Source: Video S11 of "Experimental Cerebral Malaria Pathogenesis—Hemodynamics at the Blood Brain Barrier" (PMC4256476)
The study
The authors film small blood vessels in the brain cortex of living, anaesthetised CBA/CaJ mice through an opening in the skull. They compare Plasmodium berghei ANKA infection, which causes experimental cerebral malaria, with P. yoelii 17XL infection, which gives very high parasitemia without neurological signs.

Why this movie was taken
It is the neutrophil movie for the P. yoelii 17XL mice, imaged around day 5 when parasitemia exceeded 50%; a companion movie shows cerebral malaria. The caption names the vessel filmed as a cortical postcapillary venule; it does not identify the other vessels in view. Evans blue, injected into the blood, marks the vessel lumen (red); unlabelled blood cells exclude it and look dark. Injected eFluor 450-conjugated anti-GR-1 antibody labels the surface of neutrophils (false-coloured green). Single-panel confocal intravital movie, 100 frames, printed clock 0 to 161.37 s (about 1.6 s per frame). Scale bar 20 µm.

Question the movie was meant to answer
Where are labelled neutrophils in the venule during hyperparasitemia, how many are there, and how do they behave over time?

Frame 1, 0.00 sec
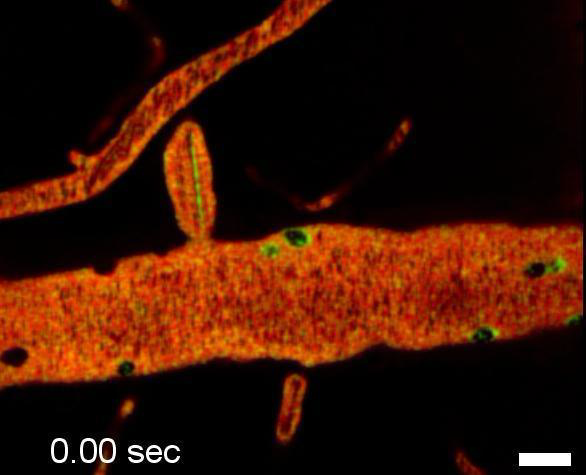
The cortical postcapillary venule, about 40-45 µm wide here, collects blood from small vessels and is the segment where leukocytes normally leave the central stream, roll on endothelial selectins and arrest through integrins. Evans blue fills the plasma, while blood cells exclude it. Fine dark mottling throughout the lumen, and oblique dark streaks in the narrower vessel above, fit densely packed red cells moving too fast to be resolved, so these vessels appear perfused. The movie asks whether neutrophils accumulate, adhere or crawl when parasitemia is extreme but the mouse shows no neurological signs.

At the start, neutrophils are few: about five or six GR-1-positive profiles, mostly along the venule's margins. The clearest show a labelled rim around a dark core, as expected for surface antibody on a dye-excluding cell roughly 8-10 µm across. Similar-sized dark cells with little or no label, such as the one near the lower wall, are probably other leukocytes; GR-1 antibodies can also bind some monocytes. The thin labelled line in the side branch is probably a labelled cell or fragment stretched by motion during scanning. The lumen's edge is sharp, with no obvious dye leak. Marginal position suggests adhesion, but only later frames can separate arrest from rolling.

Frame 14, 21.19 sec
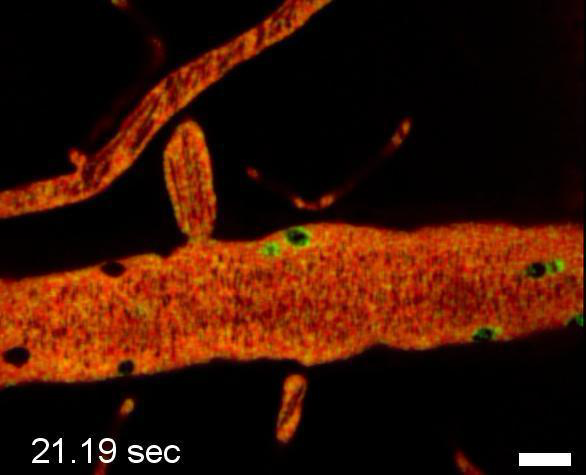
The labelled neutrophils are arrested rather than rolling. Each cell body keeps its place along the venule for 21 seconds, to within about 1-2 µm, while the dark red-cell streaks in the neighbouring vessels change between frames as blood flows. Neutrophils rolling in inflamed muscle venules cover tens of µm per second (PMC3603207), so these cells are probably held by integrins on endothelial ligands such as ICAM-1. Arrest is not inactivity: the neutrophil at the lower wall toward the far end stretches a GR-1-rich projection along the wall, from about 3 to 5 µm, without its body following. The pair further inside the lumen also stays put, so it is probably attached to the wall above or below the focal plane.

An unlabelled leukocyte at the upper wall, which looked like a notch at the start, creeps about 3-4 µm toward the side branch and becomes more fully surrounded by dye. That speed, roughly 10 µm/min, fits crawling. The other large unlabelled cell, near the lower wall, creeps about 1 µm the same way, so wall contact and slow movement are not limited to GR-1-positive cells. The labelled line in the side branch is gone within about 3 seconds, supporting a cell or fragment in transit. No new labelled cell has clearly arrested.

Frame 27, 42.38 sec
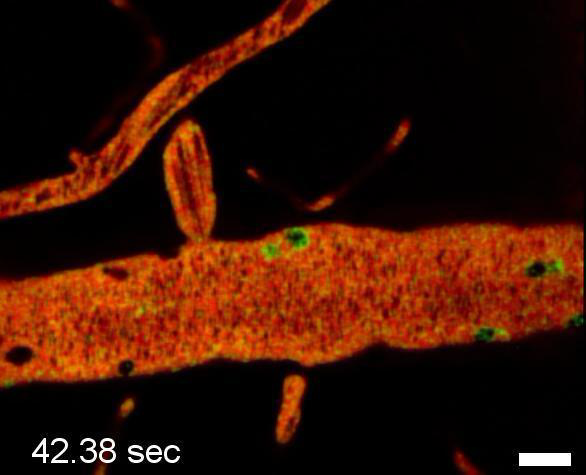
The labelled neutrophils remain firmly arrested. The bodies of all the clear GR-1-positive cells, including the pair near the side branch and those elsewhere along the venule, hold position to within about 1 µm for another 21 seconds, while red-cell streaks keep changing in the neighbouring vessels. Their adhesion therefore withstands continuing flow, and no clear new arrest or detachment occurs. One at the lower wall keeps its GR-1-rich projection stretched about 5 µm along the wall. A faint labelled patch within the lumen moves less than 1 µm, so it is probably part of a wall-attached cell or fragment just outside the focal plane. Another faint patch becomes visible at the lower wall near the large unlabelled cell by about 28 seconds and stays there; it may be a held cell only partly in the section.

The unlabelled leukocytes are the more active cells. The one at the upper wall advances only about 1-2 µm, slower than before, but flattens into a thinner profile; it may be spreading or moving partly out of the optical section. The one near the lower wall creeps another 1 µm in the same direction, about 3 µm/min. Beside the side-branch junction, a dark indentation in the lumen gradually deepens and shifts about 1 µm toward the branch. Another unlabelled leukocyte may be crawling into the plane there, though a bulging endothelial cell could look similar. The lumen remains open and its edge sharp, with no visible dye leak.

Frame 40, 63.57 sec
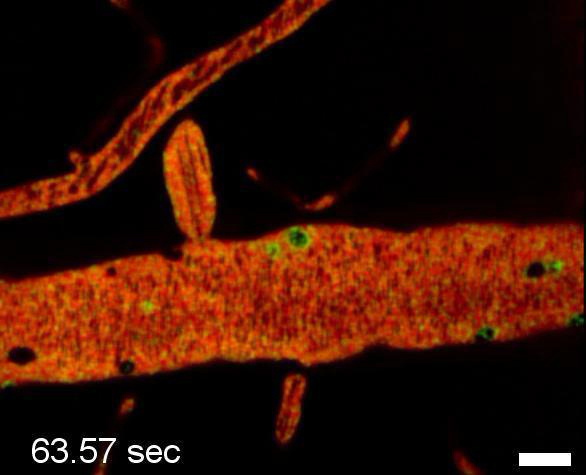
The neutrophils stay arrested through a third interval. The clear GR-1-positive cell bodies hold position to within about 1 µm while red-cell streaks keep changing in the neighbouring vessels, and none visibly arrives or leaves. One of them is reshaping: the cell at the lower wall begins to draw in its GR-1-rich projection, from about 5 to 3 µm. The faint labelled patch inside the lumen is now more compact and has shifted 2-3 µm toward the side-branch end, so it may be a slowly crawling cell on the wall outside the focal plane.

The unlabelled leukocyte at the upper wall is moving out of the optical section. Its profile shrinks from about 9 to 3 µm, briefly splitting in two before only the end away from the branch remains, and that remnant itself creeps about 2 µm toward the branch. A leading part passing out of the section with the rear following fits crawling around the curved wall better than sudden detachment. The unlabelled cell near the lower wall creeps another 1 µm. Beside the junction, the dark indentation becomes rounder and more enclosed by dye and moves about 2-3 µm toward the branch mouth, favouring a leukocyte over a fixed endothelial bulge.

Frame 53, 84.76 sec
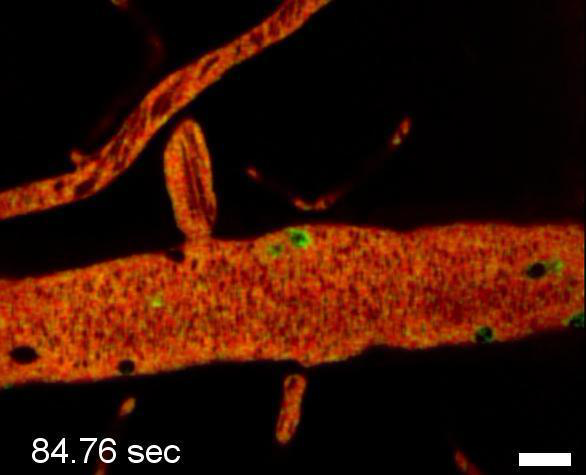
The main neutrophil population stays arrested, while one faintly labelled cell or fragment continues to crawl. The clear GR-1-positive cell bodies remain within about 1 µm of their positions as red-cell streaks keep changing in the neighbouring vessels. The neutrophil at the lower wall nearly finishes withdrawing its projection by about 80 seconds and rounds up where it sits. The faint patch inside the lumen creeps steadily another 3-4 µm in the same direction as before. At about 10 µm/min, this is far slower than rolling and matches neutrophils crawling in inflamed muscle venules (PMC4007766), which strengthens the view that it is crawling on the wall just outside the focal plane.

The unlabelled leukocyte at the upper wall completes its exit from the section: its last remnant creeps about 1-2 µm further toward the branch while fading, and is gone by about 78 seconds. The unlabelled cell near the lower wall creeps another 1 µm the same way. Beside the junction, the other unlabelled profile advances 1-2 µm toward the branch mouth and becomes a rounded body of about 5 µm, with a thin dye line intermittently visible on its tissue side. That places it within the lumen and further favours a leukocyte. No labelled cell clearly arrives, detaches or crosses the wall.

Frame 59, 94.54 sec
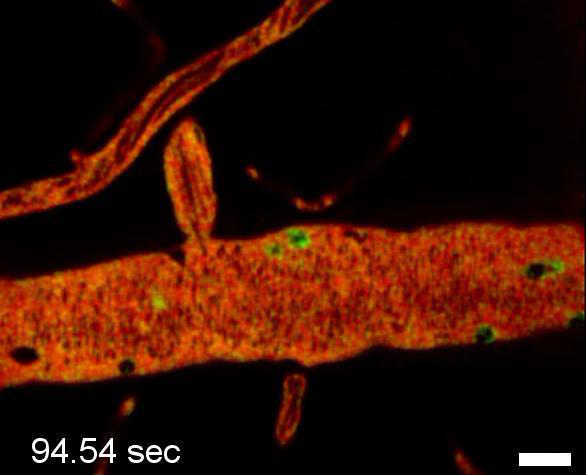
The neutrophils' arrest holds for another 10 seconds. Every clear GR-1-positive cell stays within about 1 µm of its place, and none visibly joins, detaches or crosses the wall. The faint labelled cell or fragment creeps only about 1 µm further in its earlier direction, at roughly 6 µm/min, so it has probably slowed.

Flow continues around these cells: red-cell streaks in the narrower vessel above switch within seconds between fine mottling and long parallel lines. This probably reflects varying cell spacing and flow pulses sampled slowly by the scan, rather than a lasting change in speed. Streaks also run through the side branch's neck into the venule, showing that the two are connected, though not which way blood moves. Small dark ovals come and go along the venule's upper margin near the branch mouth and the labelled pair, probably red cells slow enough near the wall to be resolved.

The unlabelled profile beside that junction shifts about 1 µm toward the branch mouth, and its rounded outline becomes a wedge as the dye on its tissue side is lost. Its total advance since the start is now about 7 µm, which fits a crawling leukocyte better than a fixed endothelial fold; pressing against the wall would explain the loss of dye behind it.

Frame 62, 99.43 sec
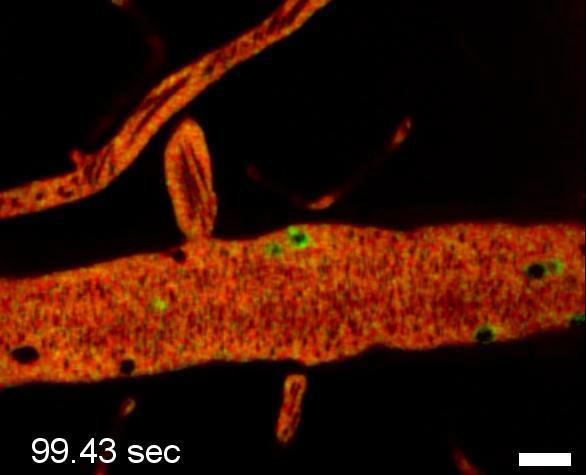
The neutrophils remain arrested for another 5 seconds: every clear GR-1-positive cell keeps its place, with none joining or leaving. The faint labelled cell or fragment moves no more than about 1 µm, within the flicker between frames, so any crawling is now too slow to measure.

The main change is beside the side-branch junction. The unlabelled profile is still a wedge open to the tissue side at about 96 seconds, but by about 98 seconds it is again a rounded, roughly 5 µm body, and dye nearly surrounds it through the last frame. Dye returning behind it suggests plasma between the body and the wall, which favours a leukocyte loosely pressed there. The loss of dye I described earlier was therefore temporary and does not indicate entry into the wall. A small depth shift or wall pulsation moving an endothelial fold through the section could produce a similar change.

Changing red-cell streaks in the side branch and neighbouring vessel show that flow continues.

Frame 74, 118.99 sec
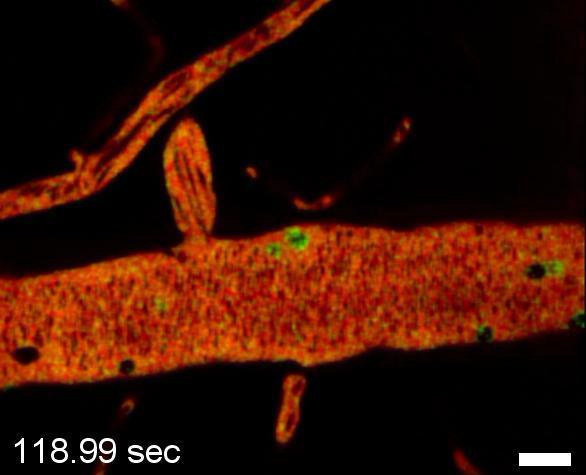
The labelled neutrophils remain arrested for another 20 seconds while blood keeps flowing. Each clear GR-1-positive cell stays within about 1 µm of its place, and none visibly joins, leaves or crosses the wall. The faint labelled cell or fragment also shows little net movement, well under 1 µm, and ends dimmer, so its earlier crawl has paused or it is slipping from the focal plane. The unlabelled cell near the lower wall pauses too, after creeping about 4 µm since the start. Faint label returns at the lower wall beside it, where a patch was held earlier, so that cell probably lies at the edge of the section.

The main change is again beside the side-branch junction. The unlabelled profile opens to the tissue side by about 103-109 seconds, then shrinks, and by 119 seconds only a faint dark trace remains, with dye filling most of its former place. A leukocyte creeping around the wall out of the section would do this, as the other unlabelled cell probably did earlier. Its advance of about 8 µm toward the branch since the start makes an endothelial fold less likely. No body appears in the tissue, so this is not evidence of transmigration. Dye stays within a sharp lumen edge, giving no visible sign of leakage.

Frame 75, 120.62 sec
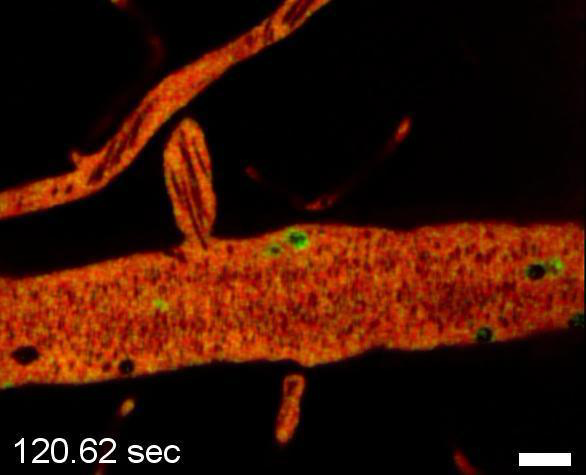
Blood keeps moving past neutrophils that stay arrested, and over these 1.6 seconds only the moving blood cells clearly rearrange. In the narrower vessel above, the long dark streaks that filled the mid-portion give way there to a roughly 40 µm stretch with few visible cells, while streaks and two short dark ovals remain further along. This probably reflects uneven red-cell spacing, although cells moving too fast to resolve could also leave that stretch looking smooth. Red-cell streaks in the side branch now reach through its neck into the venule, again showing that the two are connected.

Every clear GR-1-positive cell keeps its place. The faint labelled patch is brighter and more compact again, so its dimming at 119 seconds was probably flicker, not evidence that it was leaving the focal plane. Beside the junction, a small oblique dark trace persists at the wall, so the probable leukocyte there has not fully left the section.

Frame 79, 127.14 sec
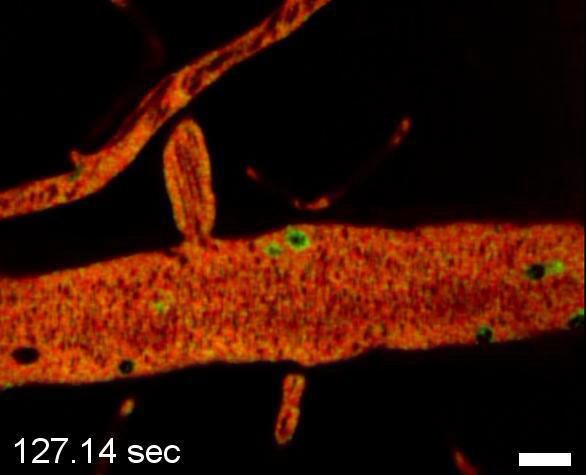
The neutrophils in the venule stay arrested for another 6.5 seconds while blood keeps moving around them. Every clear GR-1-positive cell remains within about 1 µm of its place, and none visibly joins, leaves or crosses the wall. The faint labelled patch in the lumen shifts about 1 µm, now mostly across the venule; whether it is crawling again cannot be told from so short a step.

A faint GR-1 signal appears in the narrower vessel above, at the base of its short side stub, only in the last frame. It is probably a labelled cell or fragment passing through or just touching the optical section; one frame cannot show adhesion.

Red cells rearrange there in every frame: streaks refill the sparse stretch within 1.6 seconds, and it later clears and fills again. This supports uneven cell spacing in continuing flow rather than blockage. Beside the side-branch junction, the dark profile separates into two small parts, one at the wall and one further into the lumen. A leukocyte whose body is bending out of the section could look like this, with its front and rear still partly inside.

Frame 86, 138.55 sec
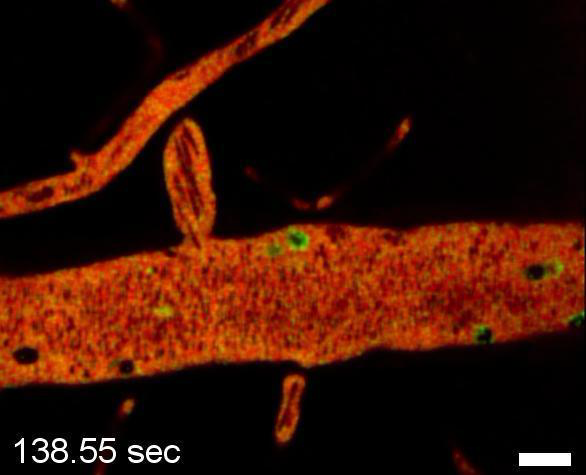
The venule's neutrophils remain arrested for another 11 seconds: each clear GR-1-positive cell stays within about 1 µm of its place, and none joins, leaves or crosses the wall. The faint labelled cell or fragment resumes its creep, covering about 1.5 µm obliquely across and along the venule at roughly 9 µm/min, so its earlier stop was a pause. A tiny labelled spot elsewhere in the lumen appears only in the last frame, too briefly to show adhesion. The GR-1 signal in the narrower vessel is gone within 1.6 seconds, supporting passage rather than arrest.

Beside the junction, the forward part of the unlabelled profile disappears by about 132 seconds, leaving a remnant about 3 µm across at the wall, further from the branch. The leukocyte at the upper wall left the section in the same order, with its rear last, so this is probably a second crawling leukocyte rather than an endothelial fold.

Red cells keep flowing through the narrower vessel, which again ends with a sparse mid-portion after filling with streaks. In the thin, probable capillary above the venule, dye-bright segments fade and return, probably as red cells and plasma gaps pass. Near the upper wall beyond the labelled pair, small dark patches emerge in the last two frames. These may be slower marginal red cells or unlabelled leukocytes.

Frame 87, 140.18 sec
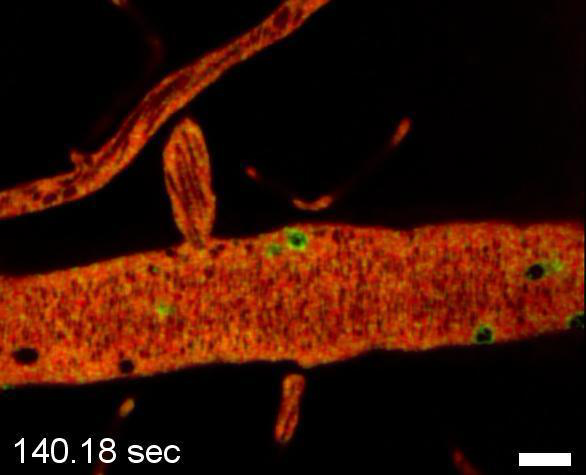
Blood keeps moving past neutrophils that remain arrested over these 1.6 seconds. Each clear GR-1-positive cell holds its place, and none visibly joins, leaves or crosses the wall.

In the narrower vessel above, red-cell streaks refill the sparse mid-portion, as after the earlier gap, again fitting uneven cell spacing in continuing flow. The thin probable capillary also regains dye at its bend.

Along the venule's upper margin, small dark ovals about 3-5 µm across are again visible near the side-branch mouth. They are probably red cells moving slowly enough near the wall to be resolved, perhaps including some arriving from the branch. Farther along, one of the dark patches I noted last time has gone and another has shrunk, which favours passing red cells over adherent leukocytes.

The tiny labelled spot in the lumen is still present, within about 2 µm and beside a small dark profile. It may be a slow or tethered labelled cell or fragment, but two frames cannot establish adhesion.

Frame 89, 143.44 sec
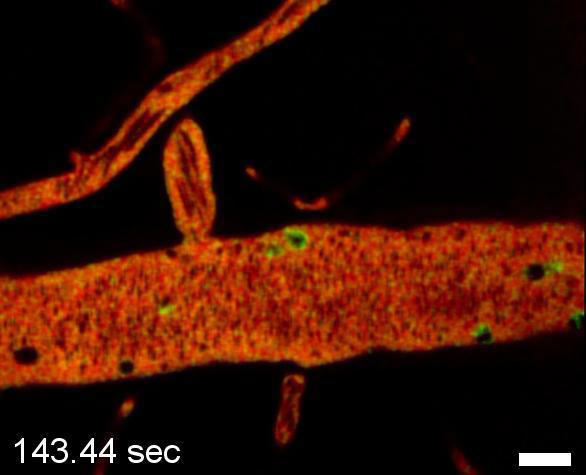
The venule's neutrophils stay arrested for another 3 seconds while red cells keep moving. Each clear GR-1-positive cell remains within about 1 µm of its place, and none visibly joins, leaves or crosses the wall. The faint labelled patch shifts less than 1 µm along the venule, in line with its resumed creep. The tiny labelled spot is gone within 1.6 seconds, so it was probably a passing cell or fragment, or one only briefly in the section, rather than a new arrest.

Red cells continue to pass unevenly: a sparse stretch reopens in the narrower vessel above, and dark cells fill more of the small vessel below the venule.

Resolved dark ovals now appear farther along the venule's upper margin, consistent with slower red cells near the wall. Near the branch mouth, one or two persist at almost the same positions, so a briefly held cell is possible. The small remnant beside the junction holds its place and is more oval than before, probably the rear of the leukocyte that crept toward the branch.

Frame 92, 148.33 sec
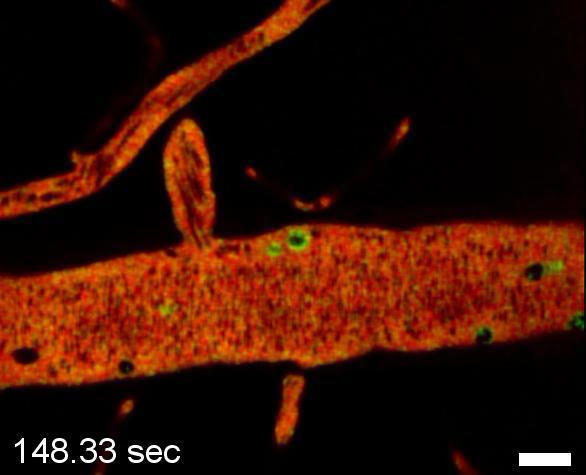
Red-cell delivery keeps fluctuating from vessel to vessel while the venule's neutrophils stay arrested for another 5 seconds. Each clear GR-1-positive cell holds its place to within about 1 µm, with none visibly joining, leaving or crossing the wall. The faint labelled patch dims without clear net movement.

The small vessel below the venule loses its dark core in steps and is nearly filled with dye by 148 seconds, so fewer red cells are probably passing through the section. In the narrower vessel above, long streaks fill the mid-portion, then thin out, while short dark ovals appear at one end. Streaks in the side branch repeatedly extend through its neck into the venule.

The ovals beside the branch mouth fade at about 145 seconds and reappear by 147, which favours a succession of slow marginal red cells over the briefly held cell I suggested. The junctional remnant stays put at the wall while these ovals change, unlike a passing cell, and the sharp lumen edge shows no visible dye leak.

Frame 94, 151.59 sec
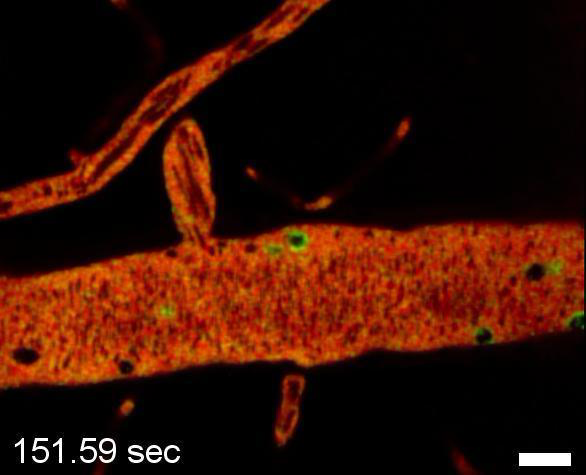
Red cells return to the small vessel below the venule, so its nearly cell-free state at 148 seconds was a temporary gap rather than a lasting loss of cell delivery. Its dark core begins to refill by 150 seconds, and by 151.6 seconds it runs most of the visible length inside a thin dye rim. That rim is probably plasma between the cells and the wall. In the narrower vessel above, dispersed streaks give way to a long central dark band with dye on both sides, consistent with red cells travelling in the axial stream.

The venule's labelled neutrophils stay arrested to within about 1 µm, with no clear arrival, departure or wall crossing. The faint labelled patch also holds its place. Dark ovals near the branch mouth fade by 150 seconds, then others appear at slightly different positions, again favouring passing marginal red cells. The junctional remnant becomes rounder, with a little dye on its tissue side, which places it inside the lumen and suits a leukocyte's trailing end.

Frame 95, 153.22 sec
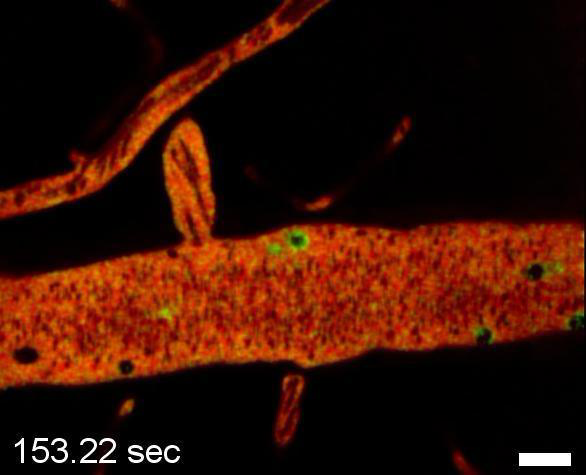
Red cells redistribute within the flowing vessels while the venule's neutrophils stay arrested for another 1.6 seconds. In the narrower vessel above, the central dark band gives way to cells crowded toward the wall facing away from the venule, with a broad dye-rich strip on the opposite side. The axial arrangement I described last time was therefore momentary. Uneven cell entry, or the vessel's bends, could push the cell stream off-centre.

In the side branch, fewer, narrower streaks remain and its far end fills with dye, suggesting a brief drop in red cells there. The dark ovals just beyond its mouth disappear at the same time, which fits marginal red cells supplied by the branch, though one coincidence cannot establish flow direction. The small vessel below keeps its refilled dark core.

Each clear GR-1-positive cell holds its place, with none visibly joining, leaving or crossing the wall. The junctional remnant, probably a leukocyte's trailing end, also stays put.

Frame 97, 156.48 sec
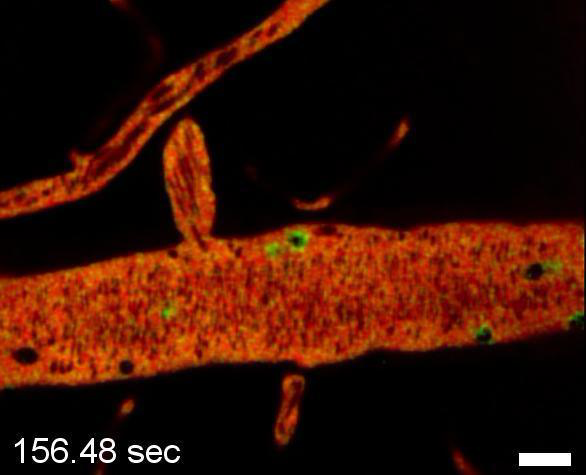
Slow marginal red cells are again evident along both walls of the venule, while its neutrophils stay arrested for another 3 seconds. Beside the lower wall, between the two large dye-excluding cells, a row of small dark profiles only a few µm across becomes clear by 156 seconds. They are probably red cells slowed near the wall, although one cell caught by successive scan lines could look similar. A flattened dark profile about 7 µm long also appears just beyond the labelled pair in the last frame. It may be a passing cell, and a single frame cannot show adhesion.

The dark ovals near the branch mouth return by 155 seconds as the branch's core darkens, although its neck is then mostly dye-filled. By 156 seconds a dark streak runs through the neck and an oval lies just beyond it, so some marginal cells may pass between branch and venule, in a direction the frames do not show. In the narrower vessel, the off-centre cell stream breaks into separate streaks and clusters.

Each clear GR-1-positive cell holds to within about 1 µm, with none visibly joining, leaving or crossing the wall. The junctional remnant persists.

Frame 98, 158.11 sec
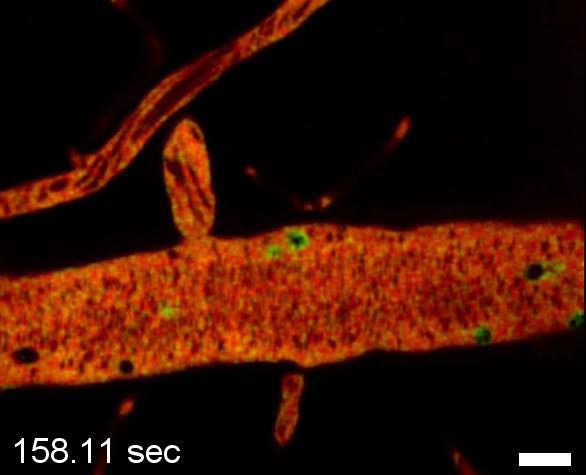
The slow marginal cells in the venule prove transient, while its neutrophils stay arrested for another 1.6 seconds. The row beside the lower wall breaks up into a few small profiles at other places, and the flattened profile beyond the labelled pair is gone, with only a few small ovals left there. These were therefore probably passing blood cells rather than new adhesions, and their greater visibility last time was not a lasting slowing near the wall. The two large dye-excluding cells on either side of the row do not move.

Red cells regroup in the connected side branch: the dense core separates into two or three streaks, with a broader dark profile about 7 µm long against one wall. This could be clustered red cells or a passing leukocyte. In the narrower vessel, long parallel streaks replace the clusters, and dye-bright segments shift along the thin probable capillary, fitting continued flow.

Each clear GR-1-positive cell holds its place, with none visibly joining, leaving or crossing the wall. The junctional remnant persists.

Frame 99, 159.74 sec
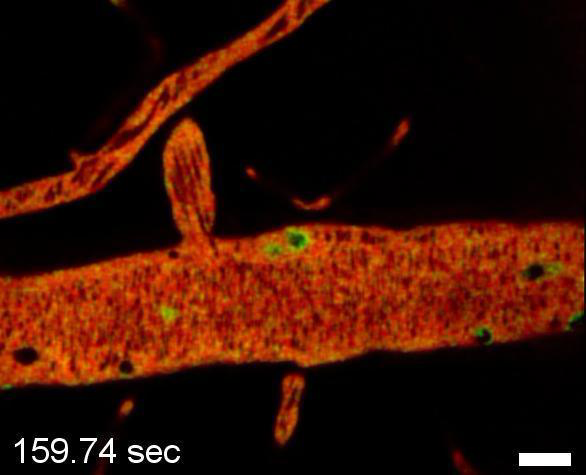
Red cells again rearrange within 1.6 seconds in the connected side branch, while the venule's neutrophils stay arrested. The broader dark profile against the branch wall is gone, replaced by fine parallel streaks along the branch. It was therefore passing, as a red-cell cluster or a leukocyte, and did not adhere. One streak now runs through the neck along one side and into the venule, so red cells probably cross the junction there, though its direction cannot be read.

In the narrower vessel, the long streaks break into clusters and leave a dye-rich stretch, again fitting uneven cell spacing. Dye also fills the bend of the thin probable capillary.

Each clear GR-1-positive cell holds its place; sharper, less complete rims on the two near the lower wall probably reflect small depth shifts. Faint label reappears at the lower wall near the large unlabelled cell, where a patch was held for tens of seconds earlier. It is probably the same attached cell entering the section again, rather than an arrival. The junctional remnant is rounder and more enclosed by dye.

